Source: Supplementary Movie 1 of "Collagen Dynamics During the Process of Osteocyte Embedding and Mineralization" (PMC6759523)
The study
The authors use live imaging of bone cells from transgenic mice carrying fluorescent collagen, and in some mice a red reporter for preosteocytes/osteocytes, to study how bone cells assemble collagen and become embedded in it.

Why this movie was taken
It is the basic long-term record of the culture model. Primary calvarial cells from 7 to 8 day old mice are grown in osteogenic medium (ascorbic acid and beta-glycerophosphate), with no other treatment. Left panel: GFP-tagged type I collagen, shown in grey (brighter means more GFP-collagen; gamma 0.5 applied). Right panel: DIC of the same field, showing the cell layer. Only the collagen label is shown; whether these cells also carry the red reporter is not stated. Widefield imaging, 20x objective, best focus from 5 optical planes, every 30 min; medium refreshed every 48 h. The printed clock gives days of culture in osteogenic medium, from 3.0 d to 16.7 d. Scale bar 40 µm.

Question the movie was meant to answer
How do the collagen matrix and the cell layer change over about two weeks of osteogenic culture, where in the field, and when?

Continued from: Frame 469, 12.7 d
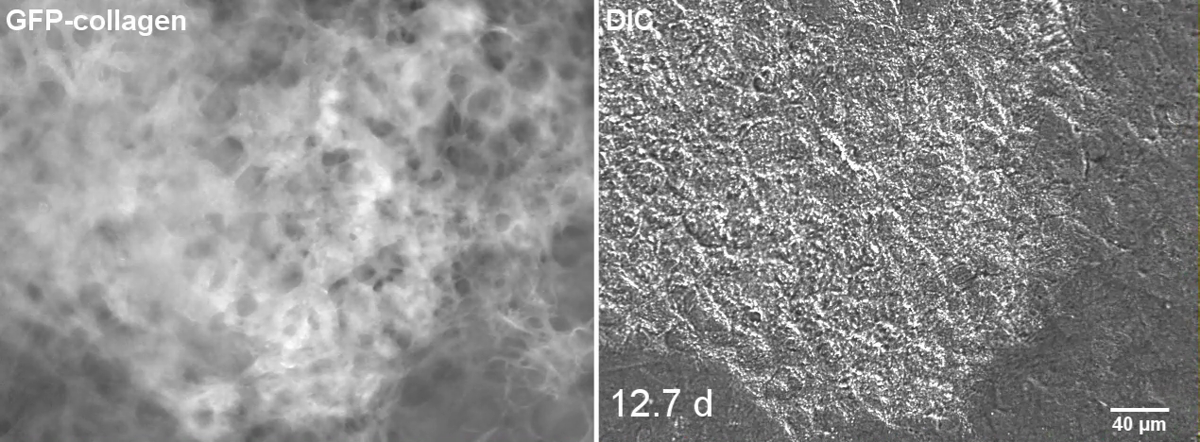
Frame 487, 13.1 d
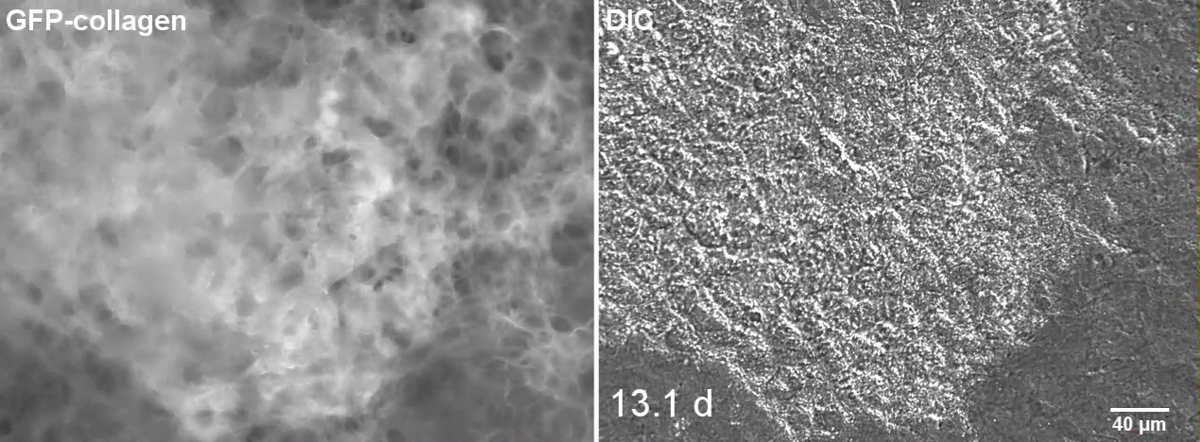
The nodule's probable mineralising front is advancing along its outer flank, and it seems to follow the collagen. Between 12.7 and 13.1 d, refractile granularity builds into ridges reaching outward along the upper flank and fills in toward the lower flank, most clearly from about 13.0 d. Between them, a smooth bay largely matches a cluster of dark gaps with little GFP-collagen, as expected if mineral nucleates in matrix rather than across cell bodies. Yet the straight fibre and its radiating fibrils farther out still lie in smooth tissue, so collagen alone is not enough; young matrix probably needs to mature first. Without a mineral label, this remains inference.

The cells leave the older scaffold nearly unchanged. Its gaps sharpen at 12.9 d and soften abruptly at 13.1 d in the same places, so focus explains part of the haze noted at 12.7 d, and those gaps have not simply filled with collagen. Cells may still occupy them, but embedding is unproven. A few loose bodies pass outside without disturbing the matrix.

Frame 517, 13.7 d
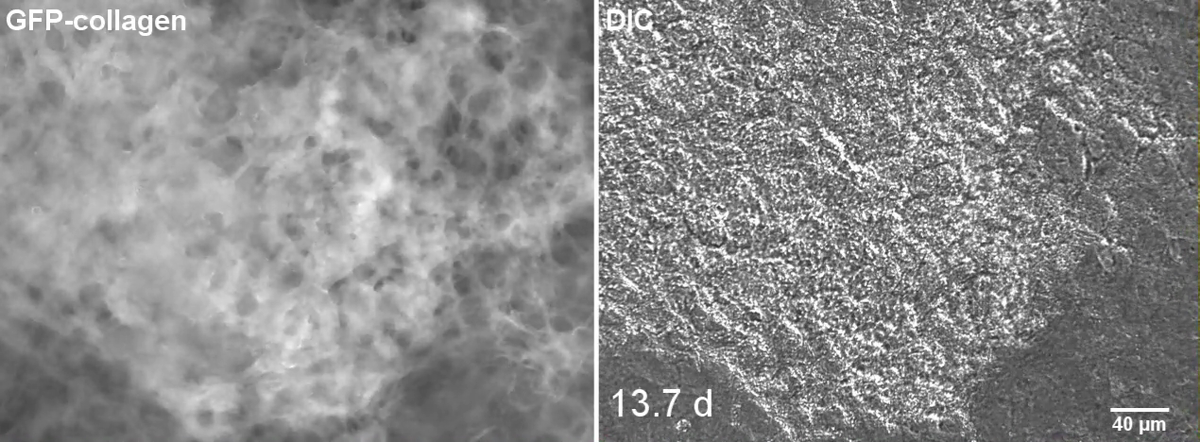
The nodule is mostly in a holding phase over these 14 hours, with its probable mineralising front nearly stalled along the lower edges and only slight additions on the upper flank. There, refractile ridges become denser around the smooth bay and a dark crease deepens beside it from about 13.5 d, while the lower boundary with collagen-poor tissue stays put. Uneven advance would fit mineral spreading only where local matrix is mature enough, though folding or contraction of the tissue could also make ridges and creases.

The cells leave the older scaffold intact: the same gaps, short straight strand and bright folds persist, with only small changes in sharpness. Such fixed gaps suit cells held within dense matrix, but their occupants cannot be seen. The outer cluster of gaps and the radiating fibrils soften together from about 13.5 d, and the DIC texture changes abruptly at the end, so focus is likelier than rapid collagen infilling. A few rounded bodies appear near the lower flank, without collagen loss.

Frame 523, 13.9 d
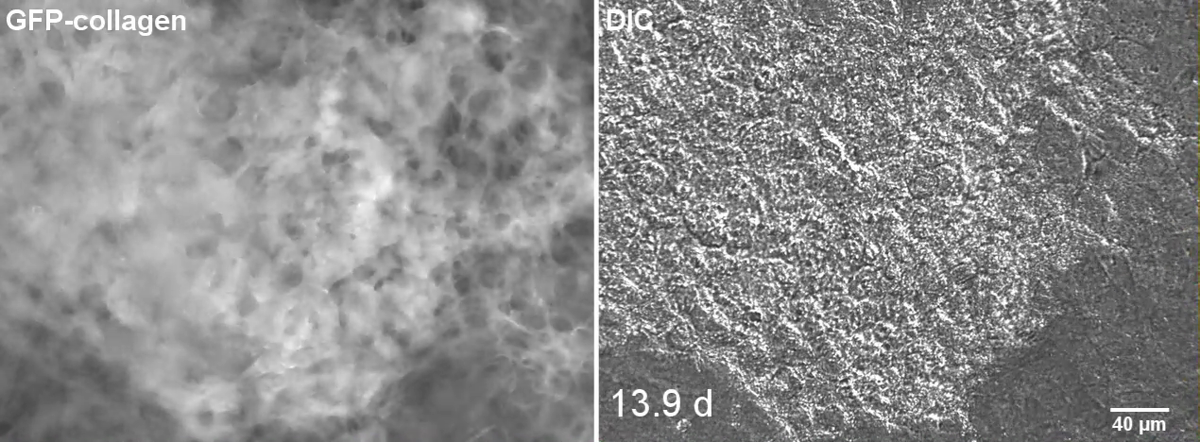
The nodule remains in its holding phase: over these few hours, the cells neither visibly remodel the collagen nor push the probable mineralising front outward. Individual cell-sized gaps, the short straight strand and the bright fold over the older mesh keep their outlines, while GFP-collagen dims slightly and then recovers across the whole area at once, which is flicker rather than collagen loss and replacement. Interlinked, perhaps partly mineralised fibrils would resist the pulling of nearby cells, and any cells still in the gaps would have little room to move, though neither stiffness nor occupancy is measured here.

The refractile ridges around the smooth bay, the crease beside it and the lower boundary also stay put, so they are lasting tissue features. In contrast, a rounded body at the tip of one flank ridge disappears without altering the ridge or nearby collagen, consistent with a loosely attached cell or debris.

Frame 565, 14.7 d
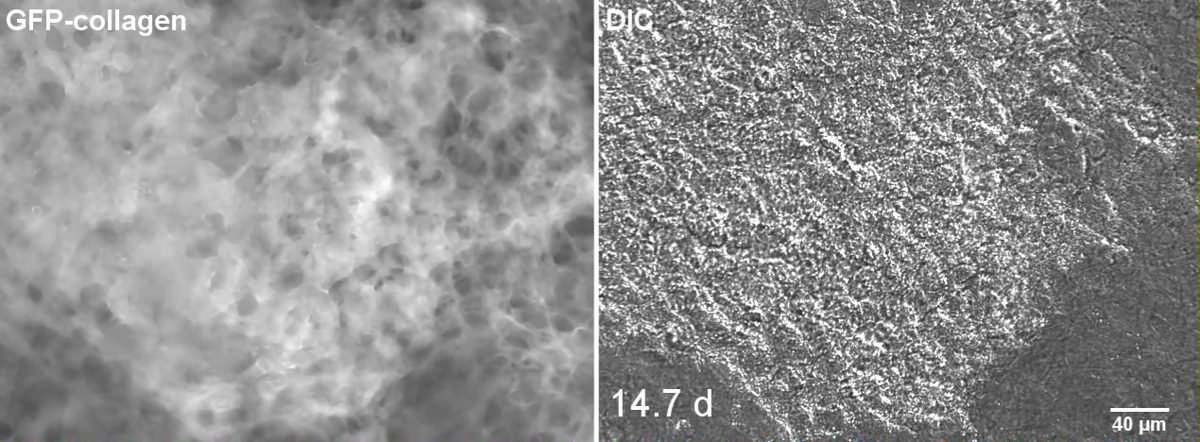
The whole collagen network is now nearly fixed, including the outer margin that cells were reshaping two days ago. Over these 21 hours, fibrils in the interior and on the outer flank alike shift by less than about half a micrometre, and gaps, folds and the bright central ridge keep their places. What change remains is subtle and lies at the margin: beside one dark pair of gaps, a thin strand becomes a clearer partition by about 14.3–14.5 d, a small dark gap nearby fades, and total gap area there falls by a few percent while the interior's stays level. Cells may be adding a little collagen at the margin, though haze could also shrink gaps. The straight fibre and its branches persist.

The probable mineralising front does not clearly advance, and the young, collagen-bearing margin stays mostly smooth, again suggesting that collagen presence alone is insufficient. That margin is nearly as still as the granular interior, so mineral need not be what holds fibrils in place there. Rounded, cell-sized contours emerge in the smooth bay by 14.7 d, over the gap-rich collagen. They fit cells occupying those gaps, but DIC texture becomes finer across the nodule at 14.6–14.7 d, so focus may simply have revealed them.

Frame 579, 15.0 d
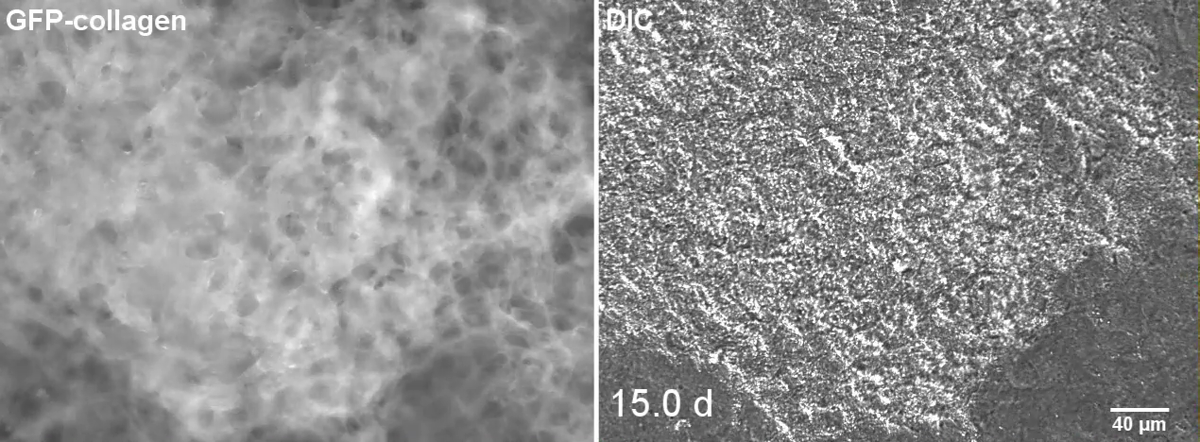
The nodule's interior stays locked in place over these seven or so hours, and the cells neither clearly add collagen nor push the probable mineralising front outward. Over the older mesh, the short straight strand, bright central ridge and individual gaps hold their positions. By about 15.0 d, a central gap and its neighbour gain crisper rims with small bright edges, while the radiating fibrils at the outer margin blur. Opposite changes like these suggest a shift in focal plane through a thick, layered matrix rather than collagen growth in one place and loss in another. If cells occupy these gaps, they probably sit at several depths, as expected in a multilayered nodule, but neither occupancy nor embedding is shown.

The DIC granularity coarsens at the same time, yet its lower boundary barely moves, so this is not good evidence of new mineral. Rounded bodies near the lower flank at 14.8–14.9 d are gone by 15.0 d without collagen loss, again fitting loosely attached cells or debris.

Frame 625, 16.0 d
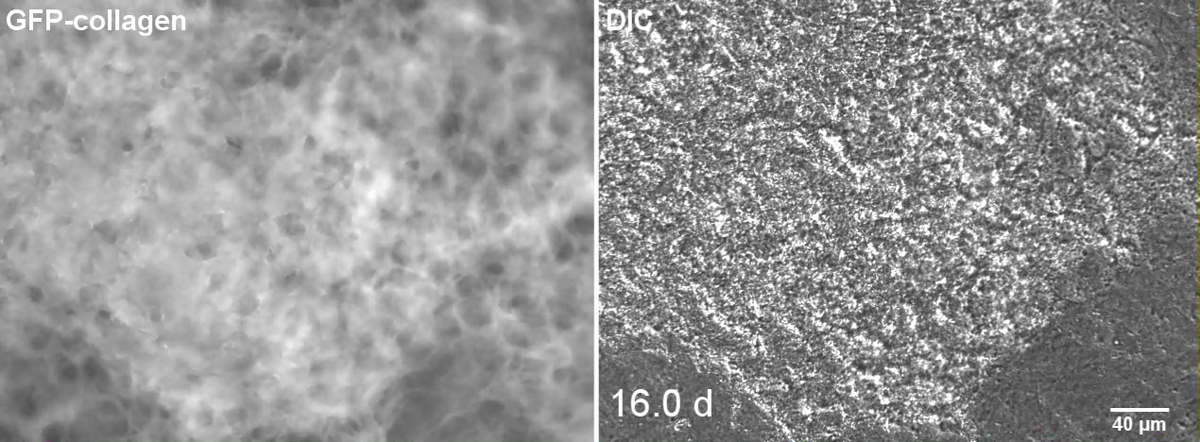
The nodule's interior remains locked through this day, while cells at its margin still appear to make small adjustments to the collagen. The bright central ridge and most gaps of the older mesh keep their places, and GFP-collagen dims around 15.5 d then recovers everywhere, so there is no clear net deposition. Toward the lower flank, a broad dark area resolves by about 15.5 d into a compact, cell-sized gap that lasts to 16.0 d. Collagen may be closing around a cell there, but neighbouring upper-flank gaps soften as it sharpens, so a change of focal depth could explain both.

The probable mineralising front barely moves, despite coarser DIC texture. One rounded body stays at nearly the same spot over the nodule from 15.0 to 15.3 d, turns granular at 15.5 d and is gone by 15.7 d, without collagen loss. A cell dying and breaking up on the surface would fit, though detachment remains possible; an embedded cell would be unlikely to vanish so cleanly.

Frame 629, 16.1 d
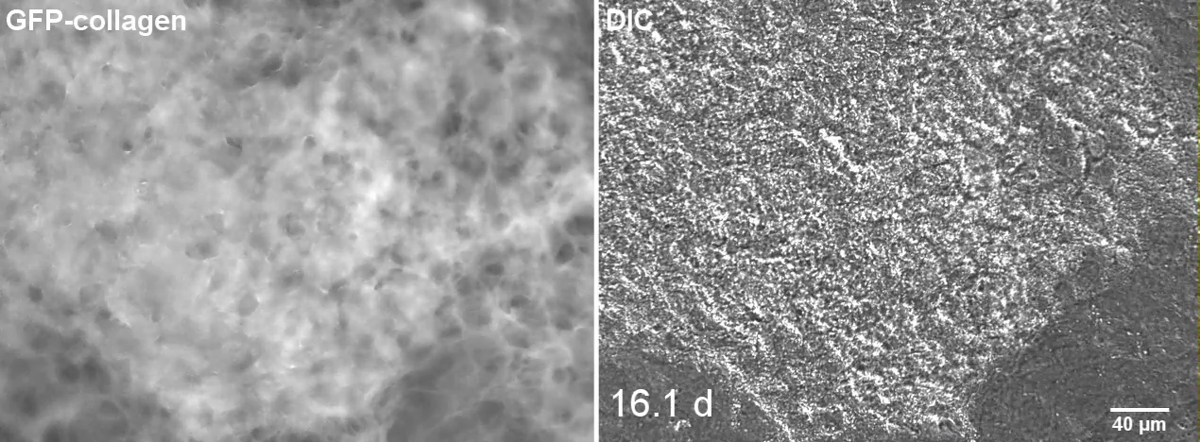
The nodule does not measurably change over these two hours. The cells neither add visible collagen nor move the probable mineralising front, as expected of an interior whose matrix alters only over days. The bright central ridge and the gaps of the older mesh keep their places, while several gap rims and the strands between the outer-flank gaps sharpen together within one step of an hour or less and then hold. In that same step, the DIC granularity turns finer across the whole nodule. A refocus explains this better than collagen assembly or loss of mineral.

The upper-flank gaps that softened by 16.0 d are back in the same positions, so they had not filled with collagen. This strengthens the focal-depth explanation offered then and weakens the case for matrix closing around a cell. Rounded, cell-sized contours also show more clearly at the nodule's lower edge, probably cells bordering the granular matrix, though their identity and embedding remain unproven.

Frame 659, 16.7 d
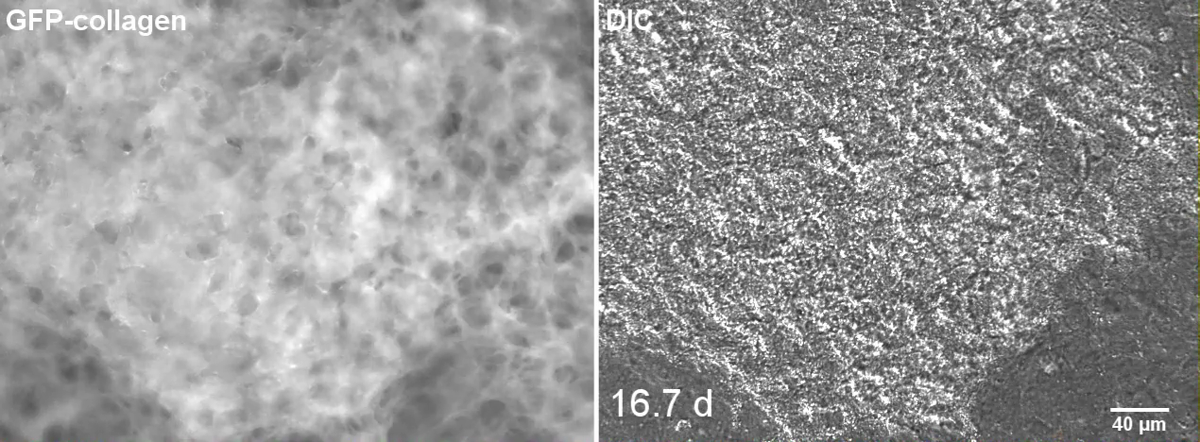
The nodule ends the record in its locked state. Over these 15 hours the cells neither visibly build nor dismantle the scaffold, and the probable mineralising front does not advance. The bright central ridge, the interior gaps and the outer-flank gaps hold their places, and the granular texture still stops at the same lower boundary. GFP signal rises by roughly a tenth, but proportionally no more in the nodule than in collagen-poor tissue, so it is not evidence of local deposition. Gap rims look crisper at 16.7 d, while rounded, cell-sized contours emerge on the upper flank as the DIC granularity softens. Because these changes arrive together, focus explains them better than new collagen or cells settling in. A bright body near the lower flank at 16.6 d is gone by 16.7 d without collagen loss, again fitting loosely attached cells or debris.

Across the two weeks, the movie shows local collagen foci growing into a honeycomb that stops moving, then granular patches, probably mineral, appearing at about 8.9 d and merging through the older matrix, with only slight late change at the margin. Cells probably remain in many gaps, but osteocyte embedding stays inferred.

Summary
Osteoblast-lineage cells secrete type I collagen, assemble it into fibrils and probably pull those fibrils into bundles and rims. At 3.0 d, collagen assembly is concentrated in one small patch of an already confluent layer. By 5.6 d, the cells have enlarged this mesh and started new foci, while rounded, cobblestone-like cells regroup above or within it. From 5.6 to 8.6 d, deposition thickens the scaffold into a honeycomb of cell-sized gaps, and fibril movement slows from roughly 0.2–0.3 µm per hour (3.8–5.5 d) to about 0.04 (after 7.8 d).

At about 8.9 d a refractile, granular patch, probably the first mineral, appears over the original mesh. More patches follow from 9.9 d and merge across the nodule by 10.7 d. The granularity advances along the outer flank until about 13.1–13.3 d, then stalls. Afterwards the whole network is nearly motionless; gap area at the margin falls slowly to 16.7 d, consistent with infilling, while interior gap area stays level. Loose cells repeatedly come and go without visibly damaging the collagen.

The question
The movie largely answers it. Collagen organises from a central patch (3.0 d), through a wider network with new foci (5.6 d), to a dense honeycomb covering much of the field (8.6–10.7 d). The cell layer changes from flat cells with a rough patch, through transient cobblestone-like states, to a granular nodule with a sharp lower boundary. Late brightness is not a measure of collagen gain, because field-wide steps, haze and the gamma setting affect it. The study's annotated version of this field marks the granular patches as mineral, but no calcium label confirms it. Osteocyte embedding is not demonstrated: gap occupants are not identified here, although in a sister culture Dmp1-Cre/tdTomato cells sit within similar collagen foci by 3–6 d.

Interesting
First, cobblestone-like states peak near 5.5, 7.5 and 9.2–9.4 d. Each begins within about seven hours of a sudden field-wide GFP drop at 4.8, 6.9 or 8.9 d, and these drops recur every 49–51 hours, matching the medium schedule. Another culture rounds and flattens near 7.5–7.9 d too. I am fairly confident of a medium-linked, reversible response, less of its mechanism; none is evident after the 11.0 and 13.1 d drops, where coarse texture could hide it. Shifting medium changes, with an actin or membrane label, would test it.

Second, mineral probably starts at separate points in the oldest collagen nearly six days into the record, and spares young, collagen-bearing margin. Matrix maturity may control its spread. I am confident of the delay, fairly confident that it is mineral. A live calcium-binding dye, with and without beta-glycerophosphate, would test this. Crosslinking inhibition would probe maturity, but poorly crosslinked matrix itself alters osteoblast differentiation (PMC6155528), so matrix and cell effects must be separated.

Third, collagen movement has largely stopped by about 8 d, before visible mineral, and the margin later becomes nearly as still as the interior. Denser, interlinked collagen may therefore hold cells in place first, with mineral reinforcing it, a possible step toward embedding. Confidence is good for the order, low for embedding. Confocal stacks with membrane and osteocyte reporters could establish occupancy; local stiffness measurements and actomyosin inhibition could test the mechanism.

